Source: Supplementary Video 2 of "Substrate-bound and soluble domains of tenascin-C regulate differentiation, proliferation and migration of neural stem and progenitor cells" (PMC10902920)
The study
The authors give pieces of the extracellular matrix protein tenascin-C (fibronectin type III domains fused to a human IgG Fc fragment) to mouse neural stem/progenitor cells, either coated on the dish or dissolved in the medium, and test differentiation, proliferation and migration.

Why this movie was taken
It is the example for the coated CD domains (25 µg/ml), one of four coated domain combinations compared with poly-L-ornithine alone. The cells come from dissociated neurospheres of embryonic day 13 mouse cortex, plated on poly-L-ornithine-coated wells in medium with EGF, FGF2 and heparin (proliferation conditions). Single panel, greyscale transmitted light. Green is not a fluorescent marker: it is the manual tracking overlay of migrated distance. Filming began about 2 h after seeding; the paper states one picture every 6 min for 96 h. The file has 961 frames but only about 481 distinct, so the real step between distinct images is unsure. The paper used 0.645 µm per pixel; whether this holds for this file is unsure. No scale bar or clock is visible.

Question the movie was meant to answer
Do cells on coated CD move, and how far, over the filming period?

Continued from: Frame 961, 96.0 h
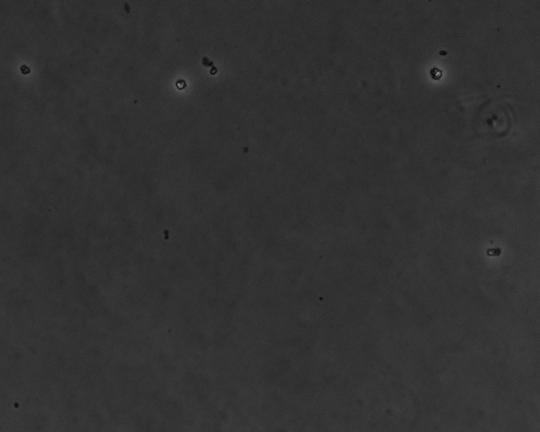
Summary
Embryonic cortical progenitors on coated CD grip weakly, probe with short-lived processes and cohere more than they spread. At 0 h they are compact single cells and small groups. By 12 h most singles extend and withdraw processes without travelling, and by 44.8 h many have become dark remnants, probably dead. The tracked cell gathers its neighbours into a compact ball by 16–24 h, probably through cell–cell adhesion. Groups then become the main movers, and they grow partly by joining: two balls aggregate at 36.4–36.8 h, and between 53.4 and 54.0 h a large cluster links to another unit by a strand, closes on it and joins it. The tracked group travels outward until about 35.7 h, fastest at 29.6–31.5 h, then shuttles until about 70 h, probably because its member cells pull in competing directions. The large aggregate sheds a dying cell at about 57 h. The tracked group makes longer back-and-forth runs from 73.8 to 81.6 h, joins a many-lobed aggregate at 85.8–86.0 h, and leaves by 87.2 h. By 87.8 h only motionless remnants are visible, and this lasts to 96.0 h.

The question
The movie answers partly. Cells on coated CD do move, mostly as groups. Relative to its start, the tracked unit lies about three single-cell diameters away at 44.8 h and in nearly the same place at 59.8 h, with its path folded into a knot, while fixed remnants rule out stage drift after the first two hours. The runs at 73.8–81.6 h add path but reverse, and about four diameters of the joined mass follow at 86.0–87.2 h. From about 14 h the track describes a group, not one cell, and rolling or fluid may contribute late. Distances in micrometres are unsure because scale and timing are. The study's example on poly-L-ornithine alone also shows singles that stall or darken, and cohesive groups that roam and shuttle, so this general pattern is not specific to CD. One example of each cannot show whether CD changes the distance.

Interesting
First, singles mostly stall or die while groups survive and travel, though group members can die too. Contact may supply survival signals or polarity, or healthier cells may simply aggregate. I am fairly sure of the pattern, not the cause. Plate cells at several densities, with N-cadherin blocking and a live death marker.

Second, processes sometimes seem to haul weakly attached groups: at 53.4–53.8 h a strand disappears as two bodies close, and at 56.4–57.4 h a splayed tip stays fixed while the aggregate draws up to it. I am moderately sure; independent crawling could look similar. Image F-actin and myosin at faster intervals, cut the process by laser, or inhibit myosin II.

Third, dead remnants hold their place until a living group passes over them. Remnants disappear after such contact at about 60–61 h and 82.6–82.8 h, one is probably dragged at about 64–70 h, and dark bodies then ride on the moving groups. Groups may stick to corpses more strongly than corpses stick to the coating. The riders change sides, which suggests tumbling. I am fairly sure of the pick-up, unsure of how much travel is rolling. Compare CD, Fc alone and poly-L-ornithine with adhesion imaging and gentle flow, and mark single cells within groups to separate rolling from crawling.

